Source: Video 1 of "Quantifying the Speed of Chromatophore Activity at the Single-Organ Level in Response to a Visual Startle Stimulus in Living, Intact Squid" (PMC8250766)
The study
The authors film the skin of living, unrestrained adult squid (Doryteuthis pealeii) in a white tank, present brief light flashes from above, and track the surface area of individual chromatophores (pigment organs that can expand or retract) on the head/arms, mantle and fin.

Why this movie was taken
The file has no descriptive caption, so its exact role is unsure. It appears to be a close-up example of one trial, with one body region in view; the region is not labelled, but is probably the mantle. No dye or marker is used; the coloured spots are the natural pigment of the skin. Each flash lasts about 100 µs, is given from 50 cm above the animal, and is set below the level meant to cause jetting. Flashes are 10 s apart. Recording was at 60 frames per second (about 16.7 ms per frame); whether this file keeps that rate is not stated. The flash time is not given. No clock or scale bar is visible.

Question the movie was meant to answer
Does the area of individual chromatophores change around a light flash and, if so, in which direction, where, how soon and for how long?

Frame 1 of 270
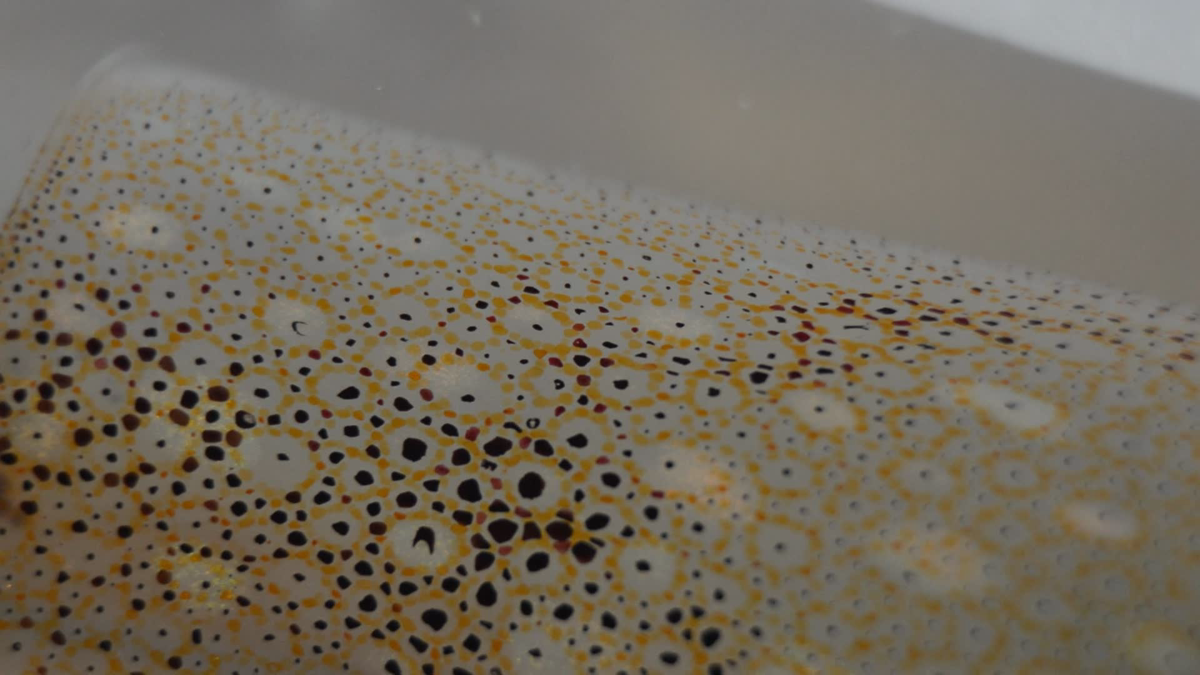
This is the skin of a living squid, probably the mantle, a sheet of neuromuscular colour organs. In squid generally, each chromatophore is an elastic pigment sac ringed by radial muscle fibres. Motor neurons from the brain make those muscles contract and stretch the sac into a disc; when firing stops, the muscles relax and the sac's elasticity pulls it back to a dot. Colour change can therefore be fast, and a chromatophore's area is a readout of its motor drive.

The yellow, red and brown pigment classes are all present, with many brown organs sitting alone in a clear territory ringed by small yellow ones. The shimmering pale patches beneath are probably reflective iridophores.

The flash tests how quickly light seen by the animal alters this motor output, and whether it expands or retracts the organs.

At this moment the skin is mostly pale but not uniformly at rest. Brown chromatophores over much of the mantle are pinpoints, while a cluster of brown and red ones is partly expanded, which suggests local, tonic drive to a group of motor units. A few sacs are horseshoe- or ring-shaped, perhaps from uneven pigment or muscle pull. One frame cannot show whether a flash has already occurred.

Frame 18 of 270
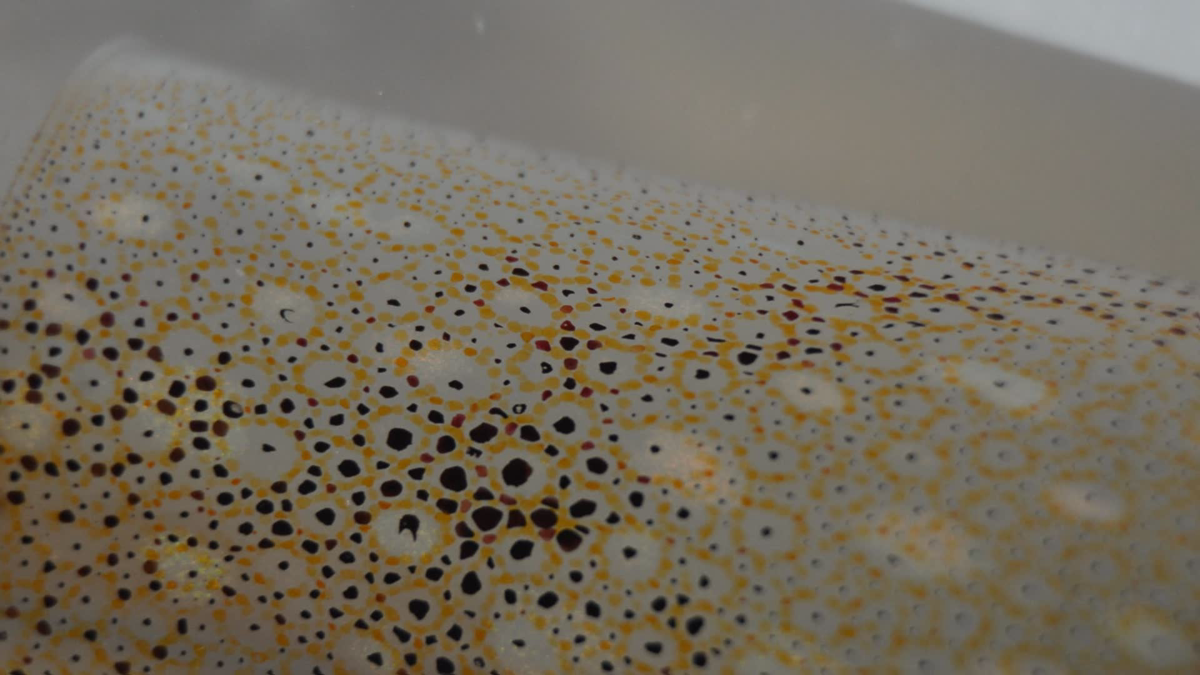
Most chromatophores hold a steady state over these 17 frames. That is only about 35 ms if, as the regular return of a sharp image suggests, every eighth file frame is a real 60-per-second camera frame and the rest are blends. The surrounding pinpoints stay retracted, and most of the partly expanded brown and red organs and the yellow ones keep their size. A sac stays stretched only while its radial muscles keep pulling against its elasticity, so the cluster is probably receiving sustained motor drive that is nearly balanced by recoil.

The balance is not perfect: one large brown sac beside the cluster's centre gains about a fifth of its area and a smaller one farther out about a third, while others change little. Tonic drive to single units therefore probably wavers even at rest.

The whole skin shifts slightly together, neighbours keeping their spacing, as expected if the unrestrained squid drifts. The horseshoe- and ring-shaped sacs keep their outlines, which favours a lasting feature of those organs, such as uneven pigment, over a passing muscle pull. No widespread response to a flash is visible, so this stretch can serve as a provisional baseline.

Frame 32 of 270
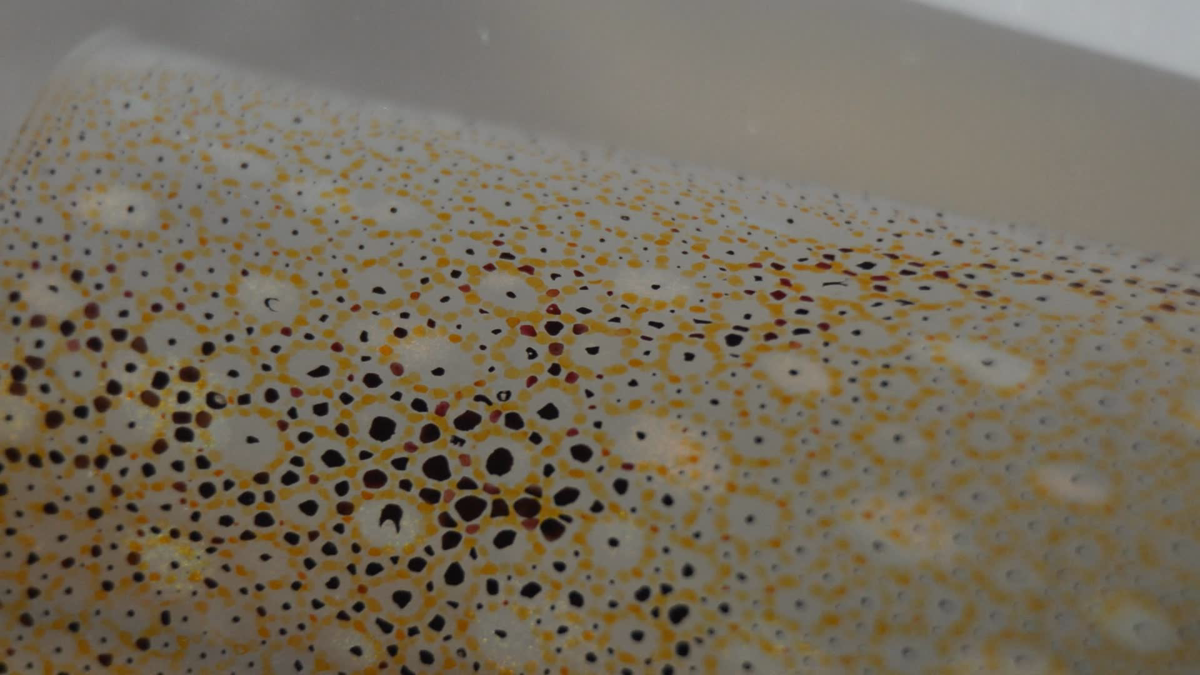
The chromatophores as a group are still holding their baseline, now for about 65 ms in all if only every eighth file frame is a real camera frame. The surrounding pinpoints and the yellow organs keep about the same area, and so do most of the expanded brown organs. A minority in the cluster open a little further, about one in eight of the larger brown organs gaining a fifth or more; one round sac near the notched one also becomes redder inside as its pigment is stretched thinner. Motor drive to those few units has probably risen slightly, while the rest receive steady drive.

This small, scattered change is unlike a shared command. Either no flash has yet acted on these motor units, or its signal has not yet reached the muscles.

The skin continues a slow slide with the spacing between organs changing by about one percent or less, so the mantle wall beneath is not visibly shortening. This fits gentle drifting or swimming of the whole animal rather than a jetting contraction.

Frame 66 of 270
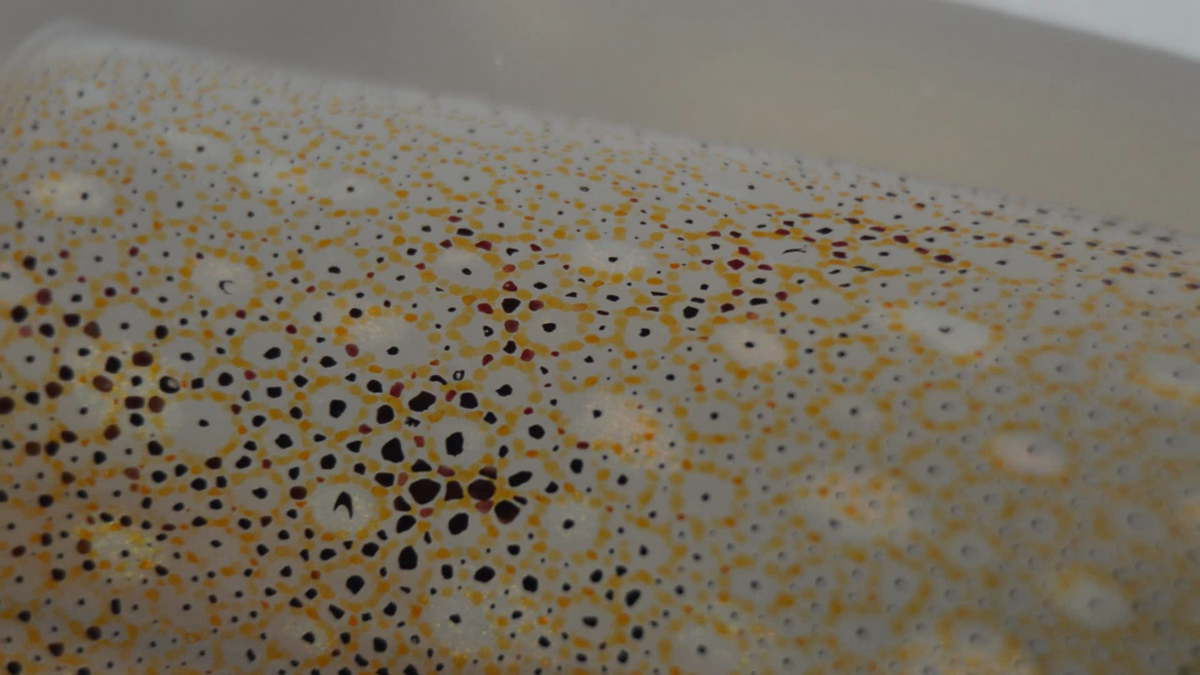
Some brown chromatophores are now retracting, the first clear change in motor output. In the expanded cluster, several of the largest discs lose area, including the one alone in its pale territory at the cluster's centre, which shrinks by about two fifths, and another above it that loses about half; their round outlines become smaller and more angular. The horseshoe-shaped sac thins too. The shrinkage is under way by about frame 40 and continues to about frame 64, roughly 50 ms if every eighth file frame is a real 60-per-second camera frame.

Neighbouring brown organs lower in the cluster shrink little, while the yellow organs and the pinpoints hold their size and the red ones show no loss. Since the spacing between organs is kept to within a few percent, viewing angle or skin contraction is unlikely to explain such selective loss.

Motor drive to a subset of units is probably declining, letting sac elasticity overcome the radial muscles; angular outlines could mean that some muscles relax before others. This patchy retraction looks more like a dip in tonic drive than a synchronous startle response, but without the flash time a link cannot be excluded.

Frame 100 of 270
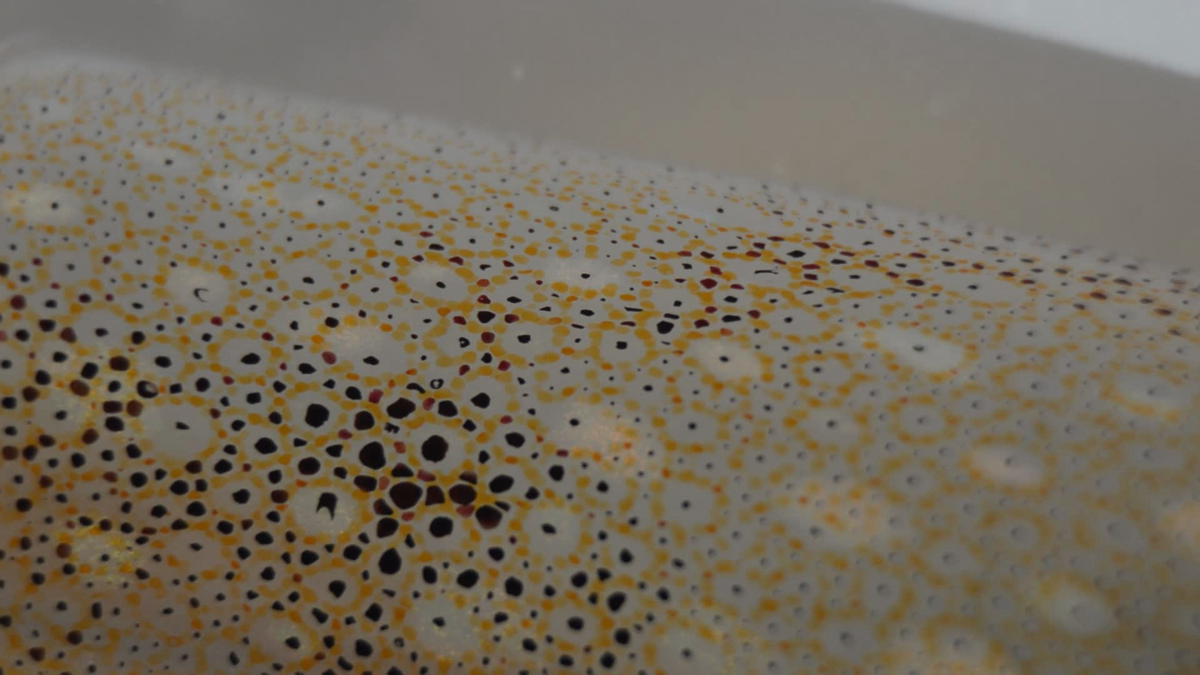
The brown chromatophores that had retracted are now re-expanding, so motor drive to this subset has probably risen again. The organ alone in its pale territory at the cluster's centre goes from a small, angular sac to a larger, rounder disc, and several brown neighbours above and beside it also fill out. The growth comes in two steps, one up to about frame 80 and another after a pause or slight dip near frame 88, about 70 ms in all if every eighth file frame is a real camera frame. The large organs lower in the cluster change less, and the distant pinpoints stay retracted.

Rounding suggests that the radial muscles are again pulling more evenly around each sac. The nearby horseshoe-shaped sac thickens but keeps its notch, consistent with a lasting irregularity in an organ that still responds to its muscles.

The drive to these units therefore dipped and recovered rather than simply fading. This could be spontaneous fluctuation or a weak response to a flash; without the flash time, these frames cannot separate them. In another squid, *Sepioteuthis*, chromatophores make small expansions and retractions even while the pattern looks stable, and these are absent after denervation (PMC3069962).

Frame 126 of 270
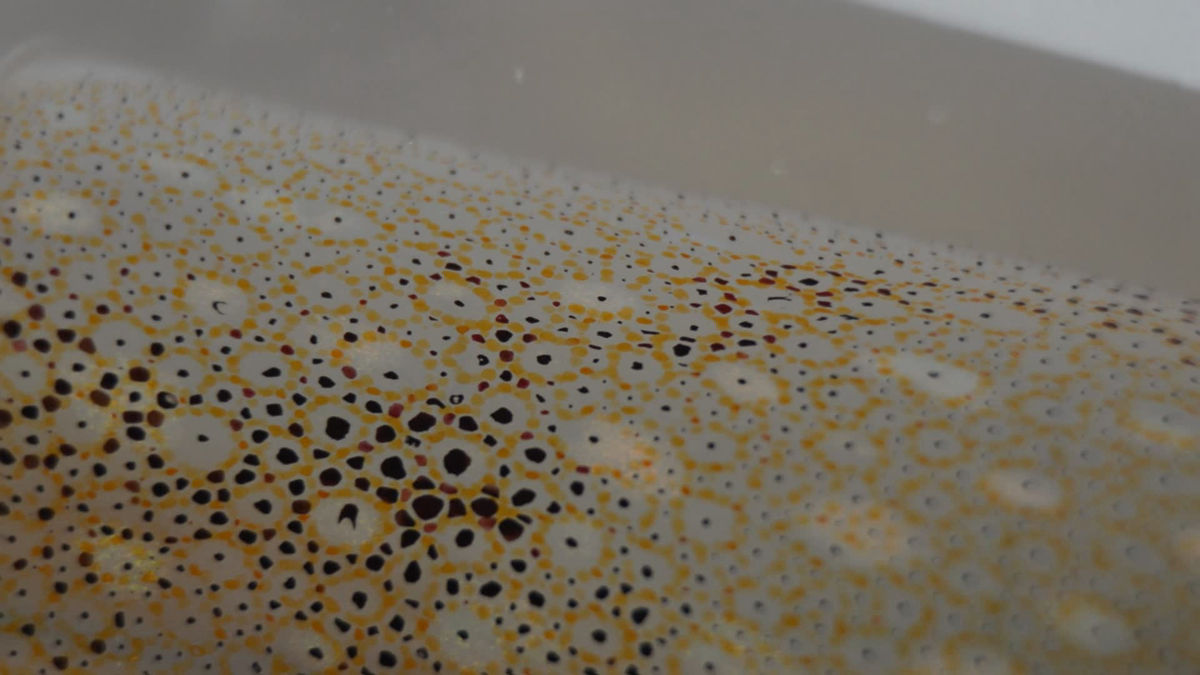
The mantle is now retracting a different set of brown chromatophores, so motor drive seems to be shifting between units rather than falling everywhere. The organ alone in its territory at the cluster's centre and the brown organs immediately above it roughly hold the area they regained. Just below the centre, two sacs that barely took part in the earlier dip first swell briefly and then shrink by about half, one to a narrow teardrop. Most of their loss comes after about frame 112, over roughly 35 ms if every eighth file frame is a real camera frame. The horseshoe-shaped sac also thins slightly.

The distances between these organs stay the same to within about a percent as the skin slides, which argues against foreshortening or mantle shortening. Because neighbours change at different times, they probably have at least partly separate motor innervation. The teardrop could mean uneven relaxation of its radial muscles; in bobtail squid and cuttlefish, single chromatophores can be shared by several motor neurons, each pulling one sector (PMC13345625). Yellow organs and distant pinpoints show no clear change, so this looks more like ongoing local fluctuation than a synchronous startle, though the flash time remains unknown.

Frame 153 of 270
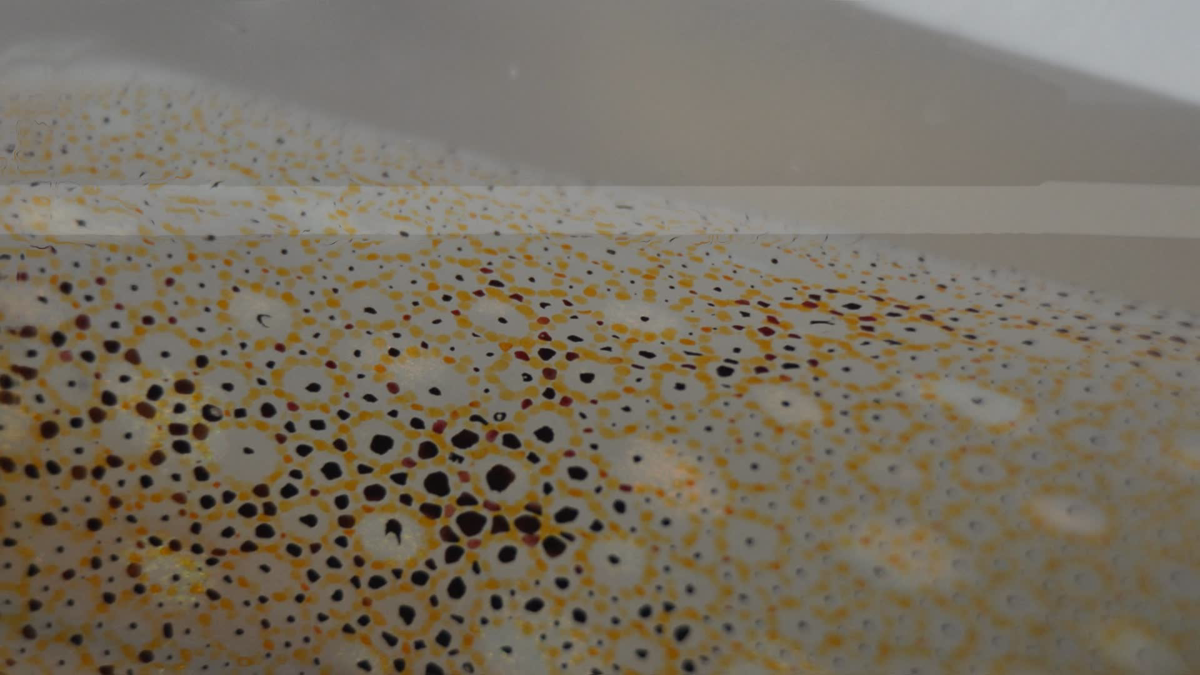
The squid's skin is still in its pre-flash state, but the first trace of the flash is now in the picture. At frame 153 a sharp horizontal strip brightens across skin and background alike, as expected if a very brief flash lit only the rows a rolling shutter was exposing; it is not a pigment or iridophore change. The strip is faint, so this is probably a blended file frame leading up to the camera frame that holds the flash. A visual response must pass from retina through brain and motor neurons to the radial muscles, so no change is expected yet.

Before the flash, the large brown organs at the cluster's centre stay expanded, and the narrow teardrop sac below them fills out slightly, suggesting modest recovery of its motor drive. Yellow organs and distant pinpoints hold steady.

My earlier suggestion that the dip and recovery might be a weak flash response now looks unlikely: they preceded this flash, and with 10 s spacing the previous one would fall well before the clip. They are better read as spontaneous baseline fluctuation.

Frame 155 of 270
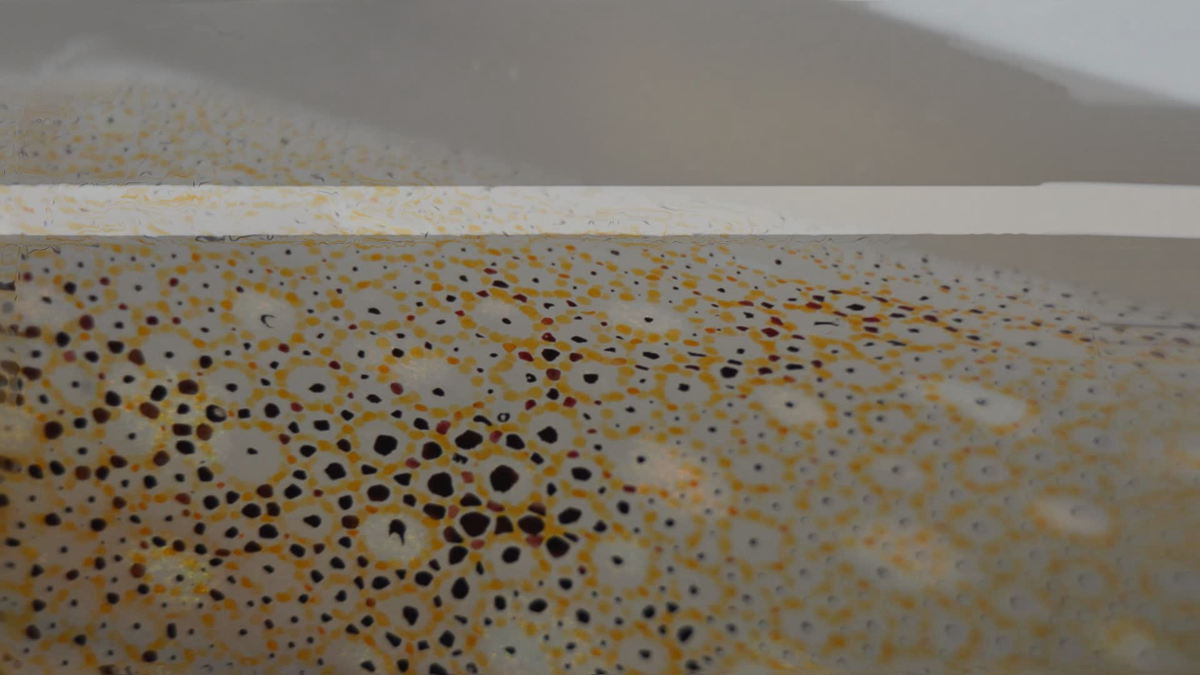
The squid's colour organs are unchanged as the flash frame approaches. The large brown chromatophores at the cluster's centre, the neighbours below them, the yellow organs and the distant pinpoints all keep their areas from frame 153 to 155 while the skin slides on together, so their radial muscles are probably still under pre-flash motor drive. Spots fade inside the bright strip because of exposure, not retraction.

The strip stays on the same rows and brightens by equal steps over three frames, whereas a 100 µs flash should light a single camera frame. These are therefore blended, interpolated frames, which also fits the smeared, duplicated organs at the edge of view. The flash belongs at the strip's peak, which has not been reached, so the stillness here is baseline and says nothing about nerve delay.

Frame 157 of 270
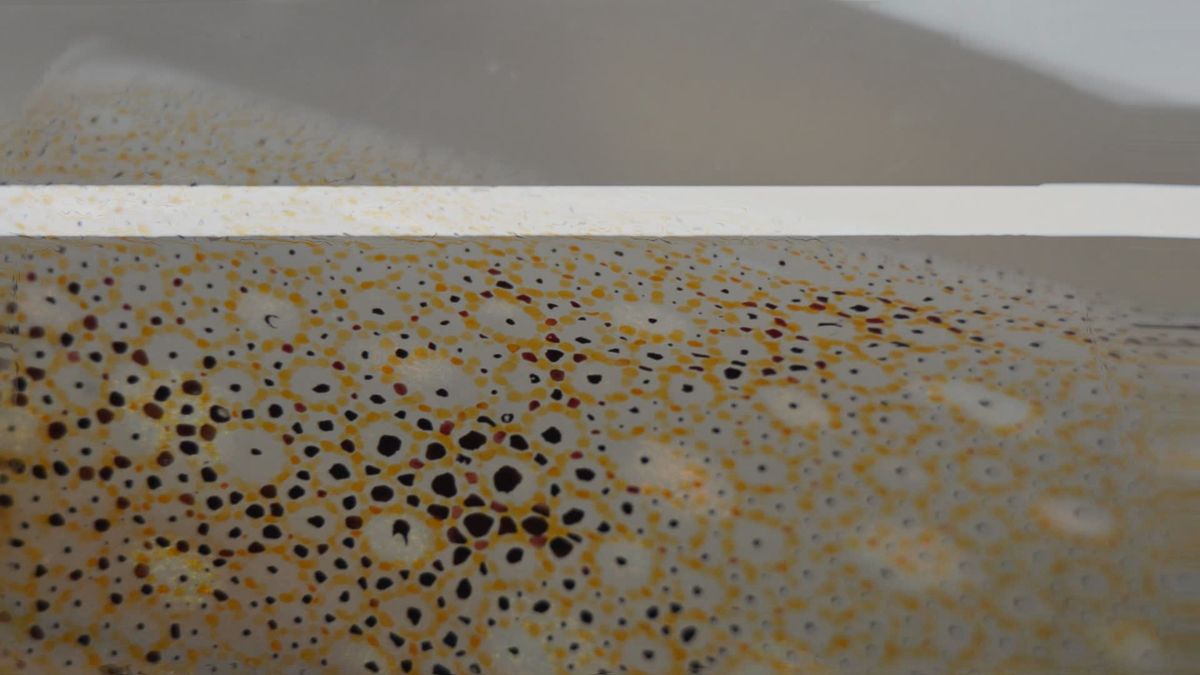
The squid's chromatophores are still holding their pre-flash state. From frame 155 to 157 the large brown organs at the cluster's centre, the smaller brown sacs toward the mantle's shaded side, the red and yellow classes and the distant pinpoints all keep their areas and outlines. The notched sacs keep their shapes too. The balance between radial muscle pull and sac recoil has therefore not visibly shifted, and the only movement is the same slow slide of the whole skin.

The exposed strip keeps brightening at each step, so the real flash frame still lies ahead. In these interpolated frames leading up to it, unchanged organs are simply the baseline. Latency should be counted from the strip's peak. Signalling from eye through brain to chromatophore muscle probably takes tens of milliseconds, which is many of these file frames.

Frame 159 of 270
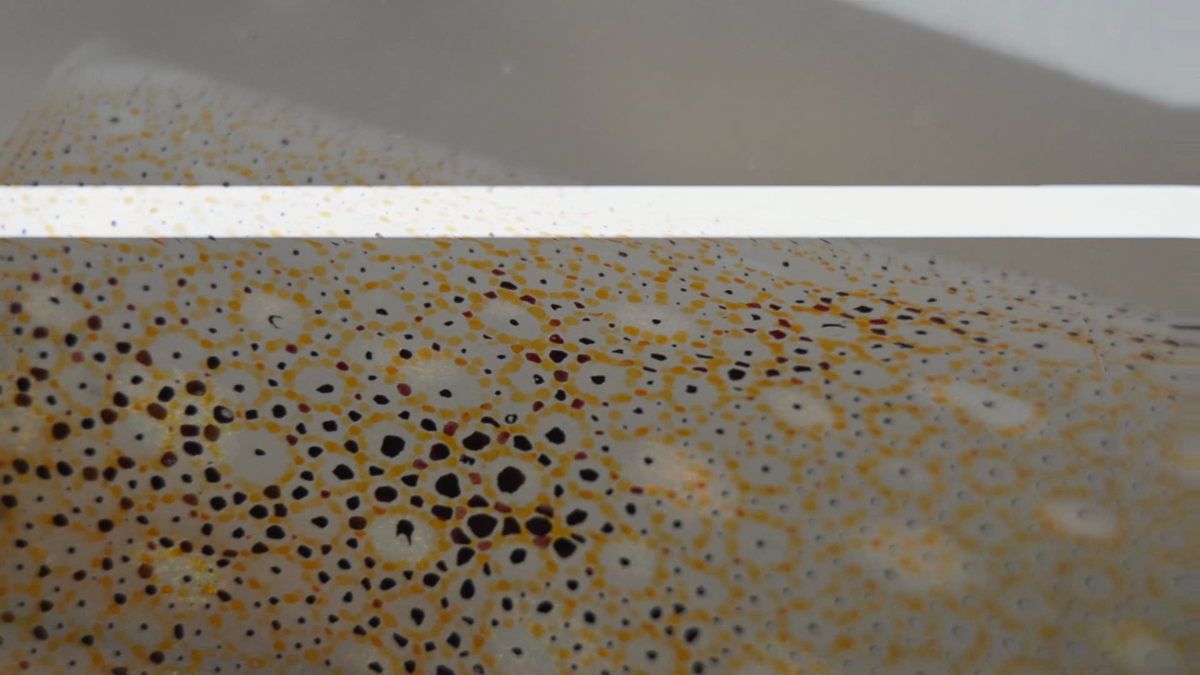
The squid's chromatophores still show no answer to the flash. From frame 157 to 159 the large brown discs at the cluster's centre, the notched sacs, the red and yellow organs and the distant pinpoints all keep their areas, so radial muscle pull and sac recoil remain balanced at their pre-flash levels. The skin keeps sliding slowly with its organ spacing intact, so there is no sign of a jetting contraction of the mantle.

Frame 159 is very near the real flash exposure: the lit strip is almost saturated but still brightening, and the small organs on the skin above the main field have lost most of the smearing of blended frames. The skin seen here is therefore essentially the state the flash acts on, and its stillness is no evidence of a delayed or absent response. Latency should be counted from the strip's peak. The cluster has room to expand or retract, whereas the pinpoints can mainly expand.

